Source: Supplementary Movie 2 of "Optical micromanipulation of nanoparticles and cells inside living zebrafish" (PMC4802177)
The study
The authors microinject particles or bacteria into living, anaesthetised transparent zebrafish larvae (about 2 days old) and test whether optical tweezers, a focused infrared laser, can be used on particles and cells inside the animal.

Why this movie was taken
It documents the injection step that precedes the tweezers experiments; no optical trapping is described for it. One whole larva is filmed in a single panel. Green is fluorescent protein in the endothelium, the cells lining the blood vessels (the line described in the methods is Tg(fli1:EGFP)). Red is the injected fluorescent nanoparticles; their size is not stated for this movie. The methods describe injection of 3–6 nl through a glass micropipette into the posterior cardinal vein, but the site is not given for this movie specifically. Microinjection starts at t = 0. The printed clock runs from 0.0 to 12.8 s over 83 frames, about 0.16 s apart. Scale bar 500 µm.

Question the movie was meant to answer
Where in the larva is the red particle signal during and after the injection, and how does it change over time relative to the green vessels?

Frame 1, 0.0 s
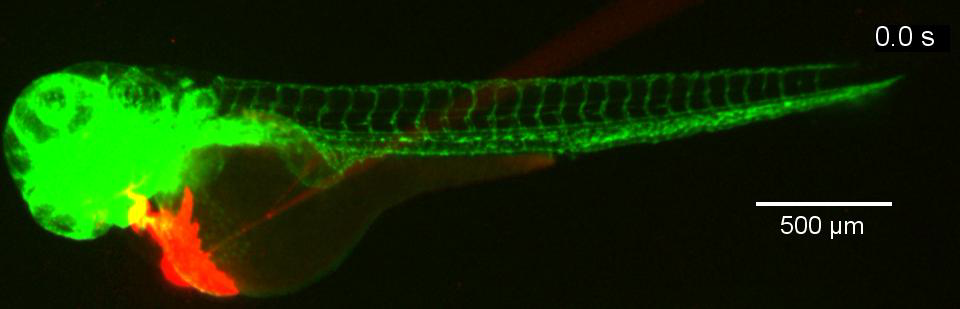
The zebrafish larva has a closed circulation, outlined here by GFP in its endothelium. Normally the heart drives blood through the aortic arches into the head and the dorsal aorta. From the aorta, blood enters the segmental arteries and the tail, then returns through segmental veins and the caudal and posterior cardinal veins. The common cardinal veins, broad channels over the yolk, carry it back to the heart. The injection asks whether nanoparticles join this loop, and how quickly.

The vascular tree is already laid out: regularly spaced intersegmental vessels link the axial vessels to the dorsal longitudinal vessel, a plexus fills the ventral tail, and subintestinal vessels drape over the dorsal yolk. GFP is saturated in the head, so single vessels cannot be told apart there by their endothelium.

Particles already fill a dense, ragged-edged pool over the anterior yolk. The signal continues without a break through the heart into a short forked stub at its outflow, while the aortic arches are still unlabelled. The pool must therefore be open, at least in part, to the common cardinal vein and heart inflow, although some leakage over the yolk is possible. It also means that delivery began before this frame.

The faint pipette crosses the trunk and tapers to this pool, so delivery is probably here rather than in the posterior cardinal vein. Apart from the pipette, the trunk and tail vessels show no clear particle signal.

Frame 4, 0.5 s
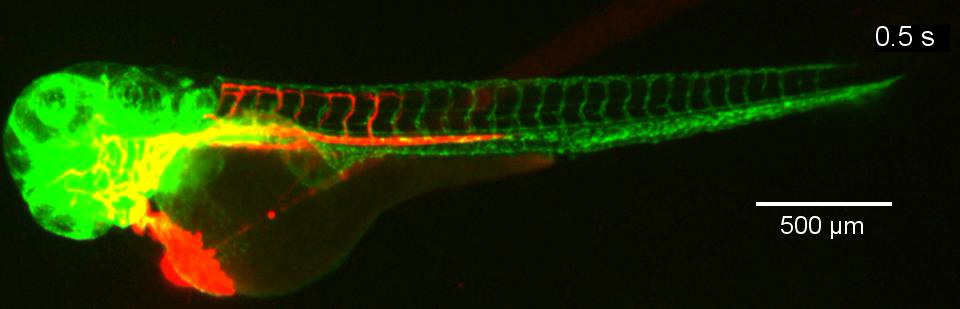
The larva's circulation is carrying the particles from the venous inflow into the arteries: from the heart outflow they cross the aortic arches and enter the anterior aorta by 0.2 s. By 0.3 s they run down the dorsal aorta into the trunk and up the first segmental vessels. By 0.5 s several anterior segmental vessels and the dorsal longitudinal vessel linking them are filled, while the tail is still empty. This order fits arterial bulk flow; diffusion could not cover such distances this fast.

The aortic front advances roughly 4 mm/s, then about 2 mm/s, perhaps because of heartbeat pulsatility or because injection pressure is falling. The pipette supports the second idea: by 0.2 s the continuous thread inside its tip has broken into beads and its shank is dimmer, so most of the visible dose has probably already left it.

Skipped segmental vessels may be veins or arteries not yet reached. A second streak along the dorsal yolk margin could be a gut artery or back-filled cardinal vein.

The patch over the yolk loses its dorsal tongue as the arteries fill, supporting a venous pool connected to the heart, though some leakage remains possible.

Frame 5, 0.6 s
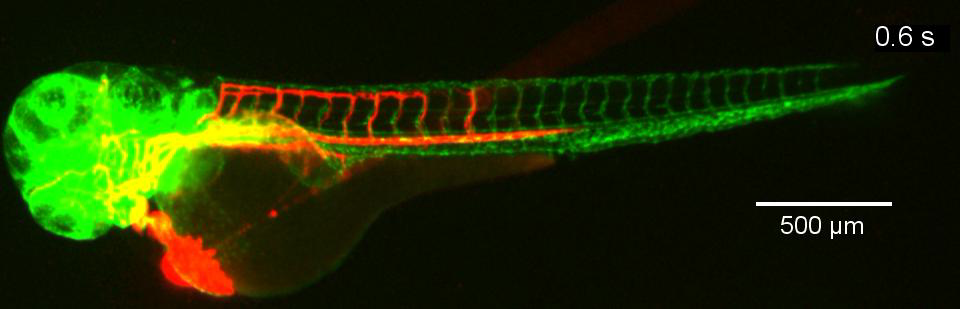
The arterial tree is now distributing particles to several beds at once, and a few segmental vessels appear to have begun draining. The aortic front passes the end of the yolk extension into the anterior tail, covering roughly 0.25 mm in one frame (about 1.6 mm/s), somewhat slower than before. Some segmental vessels fill along their full length from the aorta, including one well ahead of the rest, as arteries should. Others are bright where they join the now continuous dorsal longitudinal vessel but fade ventrally, so blood is probably descending in them. That favours veins among the vessels skipped earlier, although slowly filling arteries remain possible.

A new branch runs from the aorta region into the gut plexus and turns toward the yolk, strengthening the gut-artery reading. Thin cranial vessels also fill forward and dorsally. The axial vein beneath the trunk aorta still lacks clear signal, so the bolus has not visibly completed the loop.

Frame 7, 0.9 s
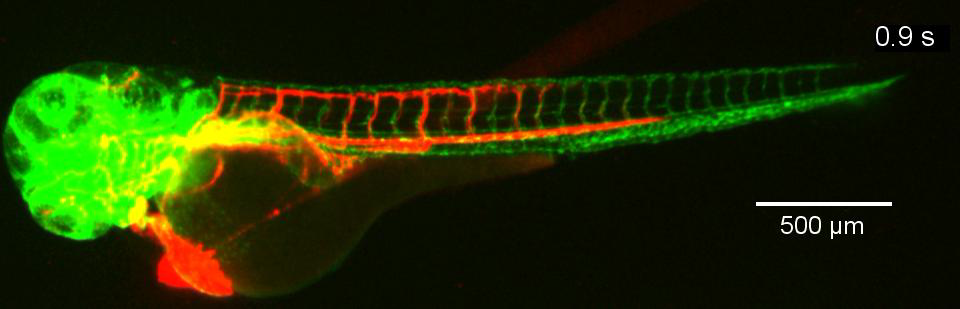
The circulation now shows its first clear trunk venous return: particles that went out along the aorta are coming back through the posterior cardinal vein. By 0.8 s, one of the segmental vessels that had been filling from the dorsal longitudinal vessel is bright to its base and empties below the aorta. From that junction the stream runs headward only, lengthening by 0.9 s while the vein just tailward stays empty. This confirms that vessel as a vein, and a second, more anterior one appears to be draining too.

Meanwhile the aortic front slows to about 1 mm/s in the tail, probably because each segmental artery diverts flow, and more tail segmental vessels begin to fill. The gut plexus fills into a branching net, and a hindbrain vessel brightens. The aortic arches hold less signal although the yolk patch remains dense, so the leading bolus is probably passing, with less-labelled blood behind it; pulsatile output is another possibility.

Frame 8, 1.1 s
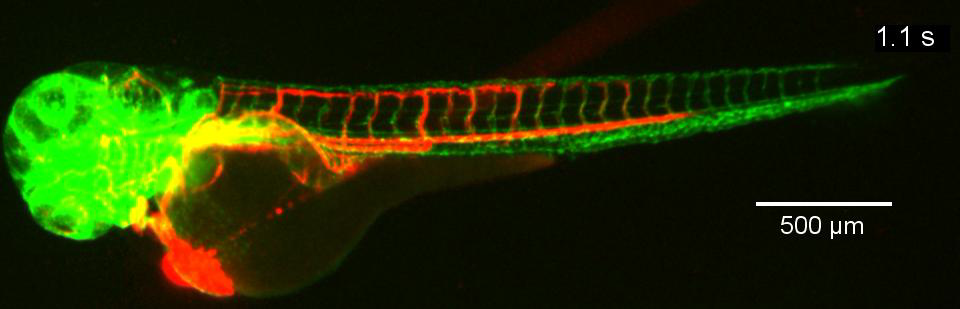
The larva's venous circulation is probably now closing its shortest loops. A band along the anterior yolk margin, linking the region behind the head to the yolk pool, brightens strongly. It fits the common cardinal vein refilling with particles returned from the head or anterior trunk. Direction cannot be read from one interval, so backflow from the pool remains possible.

The gut plexus carries particles around a bend, turning a single filled limb into a V. The thin hindbrain vessel also fills further, curving back and down toward the top of that cardinal band, which supports cranial return as one of its sources. The aortic front slows again, to about 0.6 mm/s, while a segmental vessel in the anterior tail and the next stretch of dorsal longitudinal vessel brighten. Progressive diversion into segmental vessels, or a slack phase between heartbeats, could explain this.

The aortic arches keep fading, supporting passage of the leading bolus. The thread in line with the pipette stays beaded, as it has been since 0.2 s, so little new delivery is evident, and the yolk pool is slightly smaller than at the start but still dense.

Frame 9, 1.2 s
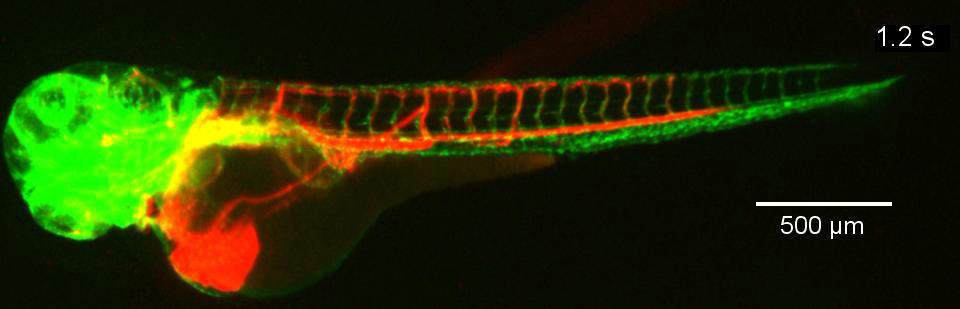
The injection site is abruptly disturbed, and particles are pushed or dragged out of the yolk pool. The pool grows by roughly two thirds in a single frame, bulging tailward and dorsally, and diffuse signal spreads along the anterior yolk margin and over the anterior trunk. A sinuous streak without obvious endothelial GFP now joins the pool to the gut side, while a bright diagonal segment crosses the trunk, near the line of the faint pipette. Both probably reflect particles leaving the pipette or smeared along its track, either by a fresh puff of injection or by the pipette beginning to move, though gut blood draining over the yolk could explain the streak. The heart dims in the same frame, so an extra pulse entering it is not evident. Flow in the wide common cardinal channel may spread this material, but leakage over the yolk remains possible.

Downstream, the aortic front continues at about 0.8 mm/s, slightly faster than in the last interval, which fits pulsatility better than progressive diversion alone. More tail segmental vessels fill, and a second segmental vein now empties into the posterior cardinal vein, while the anterior dorsal longitudinal vessel fades as the first bolus passes.

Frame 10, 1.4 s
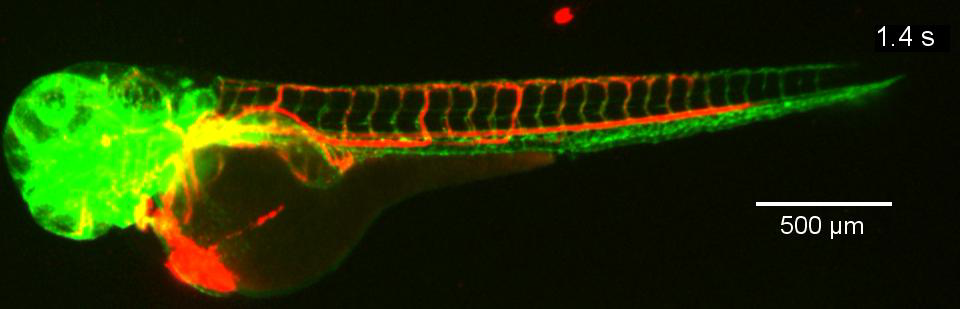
The pipette leaves here, so the larva's own circulation must now handle the particles. The faint shaft crossing the dorsal trunk is gone, and a compact particle mass sits outside the body, probably on the withdrawn tip or in an expelled droplet. The diagonal trunk segment and sinuous yolk streak vanish with it, so they and most of the 1.2 s expansion were probably caused by the pipette, and gut blood is now an unlikely source for that streak. A few beads remain over the yolk, probably left along the track.

The yolk pool drops back within one frame to about its size at 1.1 s and loses the bulge it had carried beyond the yolk margin. Such a fast reversal points to release of injection pressure or to withdrawal itself rather than to venous drainage.

Cranial blood is now returning: the hindbrain vessel reaches the top of the common cardinal band, and discrete particle streams hang from there over the anterior yolk with their lower ends short of the pool. That arrangement favours flow from the head and trunk down toward the heart inflow.

Meanwhile the aortic front still advances, at roughly 0.6-0.7 mm/s, so distribution continues as the pipette leaves.

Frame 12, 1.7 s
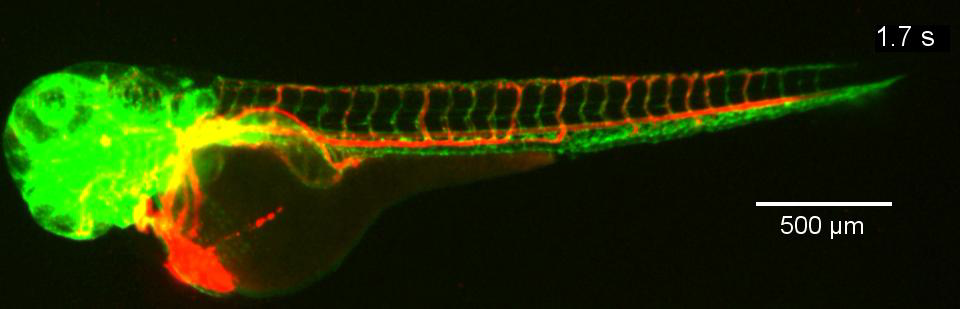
The larva's trunk circulation is shifting from arterial delivery to venous return, recruiting segmental veins progressively tailward. The segmental vein near the end of the yolk extension now empties below the aorta. Its particles turn headward, and by 1.7 s they join the stream from the next vein ahead, making the posterior cardinal vein almost continuously labelled. Above it, the trunk aorta and several segmental arteries fade, so less-labelled blood is probably following the bolus. The gut plexus also loses signal along its forward limb, suggesting washout there.

The aortic front still advances at about 0.5–0.6 mm/s. Small particle spots beneath the tail aorta may mark the first drainage into the caudal vein plexus. Streams along the anterior yolk margin lengthen toward the yolk pool, strengthening the common cardinal return reading.

The pool itself barely changes, so its abrupt retreat at 1.4 s was probably mostly pressure release or suction rather than drainage. The nearly stationary beads are probably stranded outside flowing blood.

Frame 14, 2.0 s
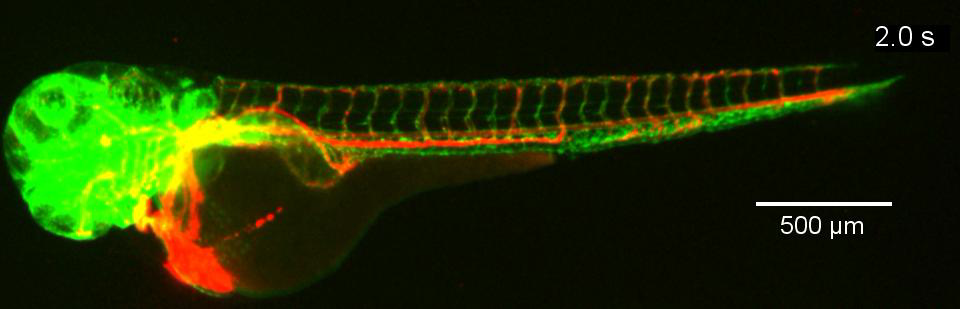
The circulation is now opening its return route through the tail: particles drain headward through the caudal vein plexus. The spots beneath the tail aorta at 1.7 s have lengthened into branching streaks that nearly join one another. The plexus just tailward of the rear spot stays empty, so segmental veins are probably feeding the network, and this confirms the drainage suspected earlier.

The aortic front slows slightly, to roughly 0.5 mm/s, as it nears the tail tip. There the signal thickens below the artery, probably where blood turns from the caudal artery into the caudal vein, although return along the vein is not yet clear. The last labelled segmental artery fills up to the dorsal longitudinal vessel, while the anterior tail aorta and several segmental vessels dim behind the bolus.

The posterior cardinal vein stays bright, and streams over the anterior yolk broaden toward the pool, consistent with continuing venous return. The ventral margin of the gut plexus brightens, so particles are still passing through that bed rather than simply washing out.

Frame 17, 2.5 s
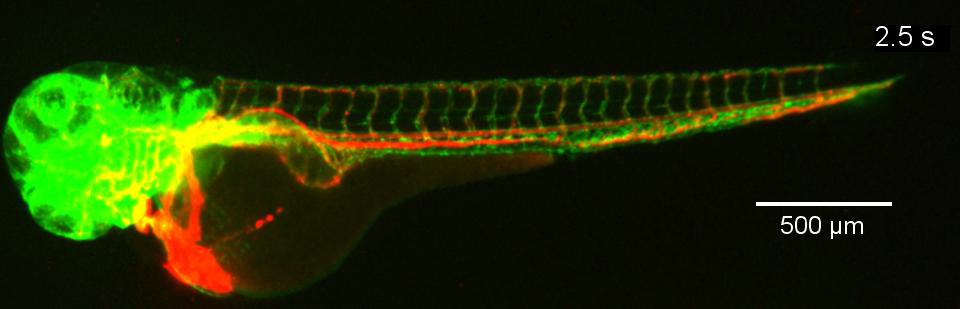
The circulation now closes its longest loop: blood carrying particles turns around at the tail tip and flows headward in the caudal vein. The ventral thickening at 2.0 s, beneath the caudal artery, lengthens into a stream along the ventral edge of the plexus at roughly 0.5–0.7 mm/s, confirming the suspected turn. Its front nearly meets the streaks further forward, where a segmental vein hooks into the plexus below the artery. Tail return therefore has two sources: the artery's end and the segmental veins.

The caudal artery and posterior segmental vessels dim behind the bolus, while the trunk aorta and aortic arches appear slightly brighter. This may be recirculated particles or a later release from the yolk pool, which persists.

In the gut plexus, signal leaves the tailward tip and brightens the ventral bend and forward limb, so blood is probably moving headward there. Broadening streams over the anterior yolk remain consistent with common cardinal return.

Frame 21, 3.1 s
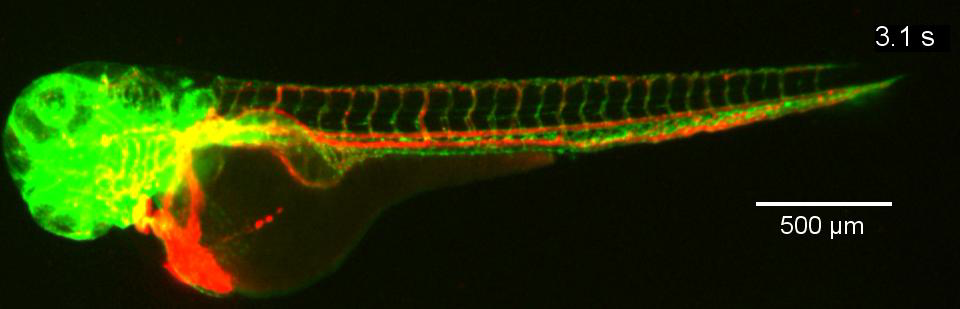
The bolus now moves through the tail's return path as a discrete slug, with unlabelled blood following it. Its front runs headward along the ventral edge of the caudal plexus at roughly 0.6 mm/s and merges with the segmental drainage further forward. The caudal vein behind it clears toward the tail tip, so most particles there are carried by flow rather than caught in the plexus.

A short tail loop also empties: labelled blood leaves the rearmost dorsal longitudinal vessel, descends a neighbouring segmental vessel by 2.8 s, then fades, identifying that vessel as a vein.

The trunk is meanwhile receiving a second arterial wave. The dorsal aorta brightens as a continuous line and several segmental vessels refill, one mid-trunk vessel strongly. Recirculation and continued release from the yolk pool could both supply this.

In the gut plexus the tailward limb clears while the forward limb stays bright, supporting headward flow. The anterior yolk streams thin, so the first return there may be waning, while the pool and stranded beads barely change.

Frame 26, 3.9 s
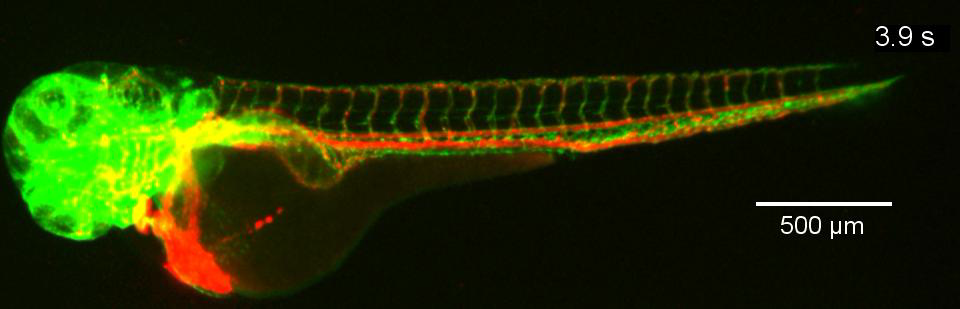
The tail's venous return is now handing its bolus to the trunk. The slug in the caudal vein runs headward along the ventral edge of the plexus at about 0.6 mm/s, reaches the front of the plexus by about 3.6 s, and joins the posterior cardinal vein. By 3.9 s that vein is continuously labelled into the trunk, while the caudal vein behind the slug has dimmed further. The plexus keeps scattered signal, probably from slower side channels or mixed recirculating blood; some particle retention cannot be excluded.

The gut plexus is washing out: its bright forward limb fades to a thin trace, so the bulk of its bolus has moved on headward.

The aorta stays labelled into the tail, but the strongly filled trunk segmental vessels dim, leaving weaker, more even signal across many segments. This fits the sharp first pass blurring into mixed circulation, as loops of different lengths recombine. The yolk pool barely changes, so it may still supply particles.

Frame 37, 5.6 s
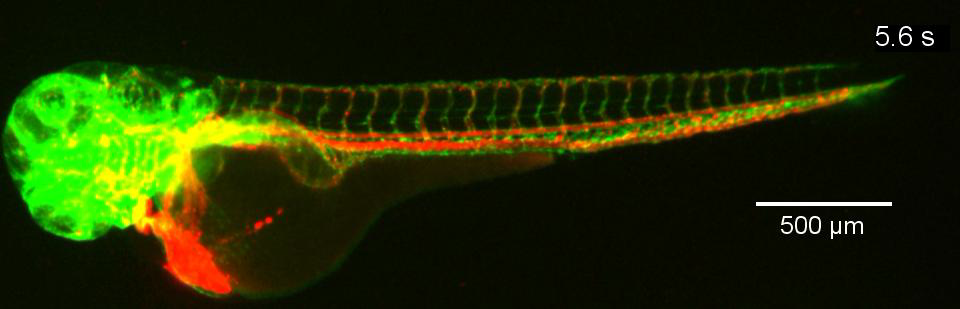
The circulation is passing the first bolus out of the tail while later, more dilute arterial blood replaces it. The slug's rear clears the front of the caudal plexus: the strong signal there at 3.9 s fades within about half a second and stays weaker, while the posterior cardinal vein ahead peaks at about 4.7 s and then dims. Particles still line the aorta, and the tail tip, which had cleared behind the slug, regains signal from about 4.2 s. The second wave seen in the trunk aorta at 3.1 s has therefore probably reached the caudal turn. A compact dense packet follows, travelling along the caudal artery at roughly 0.5 mm/s and arriving near the tip by 5.6 s.

The caudal plexus now carries fine, mottled signal along much of its length, and its total signal creeps upward although the caudal artery supplying it stays nearly level and the vein draining it fades. Mixing of blood from paths of different lengths explains the mottling. The slow gain suggests that some particles are lagging in the plexus, either in slow side channels or held at the walls.

Segmental vessels stay weakly and fairly evenly labelled, supporting mixing. The yolk pool and stranded beads barely change, so the pool drains slowly, if at all.

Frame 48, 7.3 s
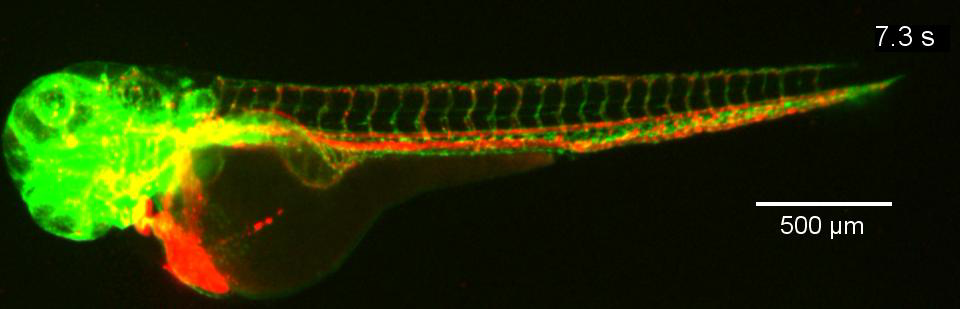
The larva's veins are clearing the first tail slug from the trunk while later blood returns through the tail. In the posterior cardinal vein, the densest signal retreats headward: by about 6.6 s the part over the rear yolk extension has thinned, and by 7.3 s the strongest stretch lies further forward. At the tail tip the dense arterial packet passes and signal dims again, as expected if blood turns there into the caudal vein.

In the rear caudal vein a compact particle spot shows that not everything keeps moving. It runs headward at about 0.2 mm/s until about 6.4 s, then slows to roughly 0.03 mm/s, far below the 0.5-0.6 mm/s of the earlier venous stream. Rolling or brief adhesion on the endothelium is the simplest explanation, though a poorly perfused channel is possible. The whole plexus also continues to gain signal while the caudal artery stays level.

Flow is much less even in the dorsal longitudinal vessel. Compact particle patches appear mid-trunk, and from about 6.6 s one stays near the top of a segmental vessel, beginning to extend down into it by 7.3 s. Opposing segmental streams may create slow flow there; clumping or brief wall adhesion is also possible. The yolk pool shrinks by only a few percent.

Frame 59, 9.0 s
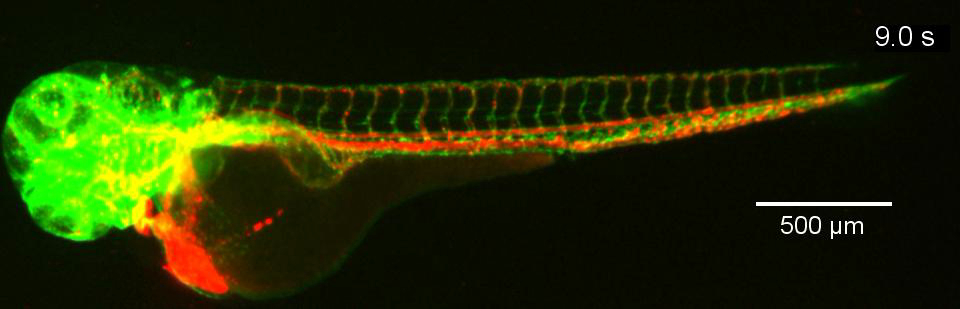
The larva's venous return continues steadily, with an occasional denser stretch riding on it. One such stretch enters the posterior cardinal vein over the yolk extension at about 8.4 s and runs headward at roughly 0.5 mm/s until 9.0 s. The vein as a whole keeps about the same signal, and the front of the caudal plexus does not thin behind the stretch, so this is a short packet rather than a clear second return of the bolus.

Particles are meanwhile arresting in small vessels. In one trunk segmental vessel, the patch at its top drops about 45 µm into it as a compact spot by 7.6 s. By about 8.0 s it nearly stops a third of the way down, then creeps only micrometres per second. Downward entry suggests a vein. Its compactness makes a particle clump more likely than simple pooling of slow blood, and lodging, wall adhesion or very weak flow could hold it there. The slow spot in the rear caudal vein also comes almost to rest, supporting the adhesion reading there.

Patches of the caudal plexus now stay bright at fixed places while blood passes, which favours local retention over simple recirculation. The yolk pool and stranded beads barely change.

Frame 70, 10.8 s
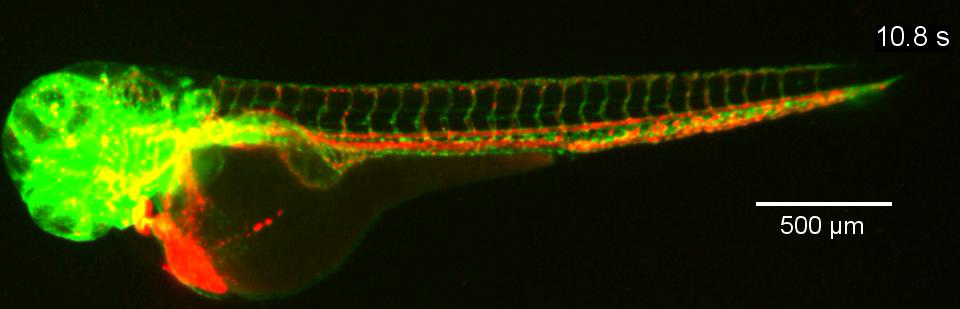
The larva's caudal plexus is now gaining particles while the vein that drains it carries fewer, so the tail is probably retaining them. From about 9.7 to 10.3 s the posterior cardinal vein loses over a tenth of its signal and becomes thinner and more even over the yolk extension. Over the same seconds the plexus brightens along almost its whole length, including the ventral edge at its front, and several patches stay bright in place from frame to frame. The caudal artery brightens only slightly, so extra supply does not readily explain the gain. Particles sticking to venous endothelium or taken up by cells there would explain it; slow filling of poorly perfused side channels is the main alternative.

The trunk aorta stays labelled, so a circulating fraction persists beside this retained one.

The segmental vessels hold some particles back too. The compact spot in one vessel has crept only about 10-20 µm since about 8.0 s, and another vessel further headward keeps spots near mid-height. Persistence beside moving blood favours lodging or wall adhesion, though very weak local flow remains possible.

The yolk pool and stranded beads barely change.

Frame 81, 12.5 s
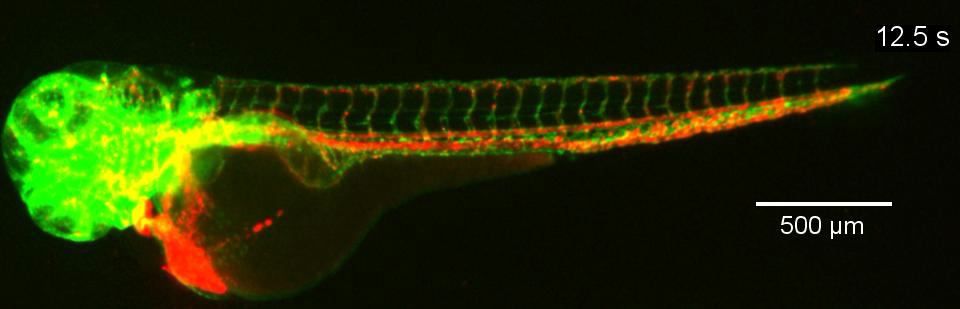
The larva's heart is still distributing particles, and another diffuse arterial wave now reaches the tail. A denser stretch of the caudal artery appears above the front and middle of the plexus at about 11.1 s, then shifts tailward at roughly 0.3-0.6 mm/s, nearing the rear plexus by 12.5 s. Recirculation probably supplies it, although slow release from the yolk pool cannot be excluded. Along its path, particles in one tail segmental vessel appear in the lower half first and near the top within about half a second, suggesting an artery filling upward.

On the return side, the caudal plexus keeps brightening and its fixed bright patches widen, while the posterior cardinal vein through the trunk stays continuously labelled but does not gain signal. Supply that goes in without a matching rise in outflow strengthens the view that the plexus is holding particles, although slow side channels could contribute. The circulation is therefore becoming well mixed in its moving part and uneven in its retained part.

Spots in trunk segmental vessels persist, at least one at mid-height with little movement, still favouring lodging or adhesion. The yolk pool shrinks by only a few percent, so part of the dose probably remains outside effective flow.

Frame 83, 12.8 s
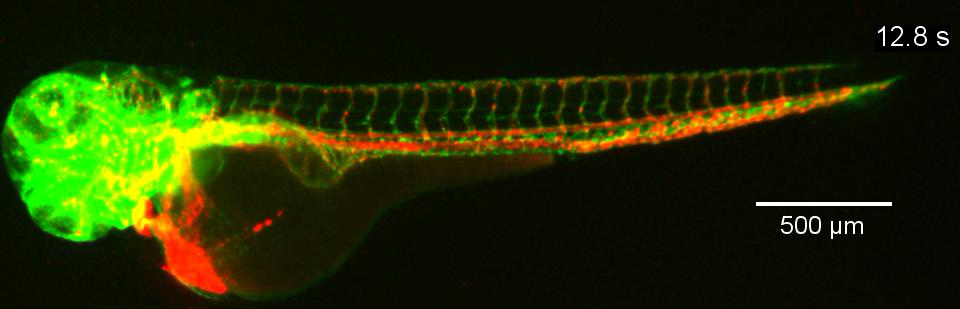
The larva's venous return still arrives in waves after more than 12 s of recirculation. In the posterior cardinal vein above the front of the yolk extension, a dense stretch of particles moves headward. It advances roughly 0.15-0.2 mm by 12.8 s (about 0.5-0.6 mm/s), leaving thinner signal tailward. This resembles the earlier venous speed, so the heart is still driving return, with uneven mixing or drainage from several beds probably producing the dense stretch.

Just above this moving blood, a compact spot in a segmental vessel stays fixed at mid-height. That supports lodging or wall adhesion, although stalled local flow could also hold it.

Particles remain in the aorta, caudal plexus and segmental vessels, largely following the endothelial GFP in the trunk and tail without obvious widespread leakage, though small leaks would not be resolved. The caudal plexus is now the brightest bed in the tail, well above the artery that feeds it. With the dense yolk pool and beads still present, the injection has yielded three fractions: one circulating, one probably held in the caudal veins and small vessels, and a local residue. How much of that residue lies outside vessels remains unclear.

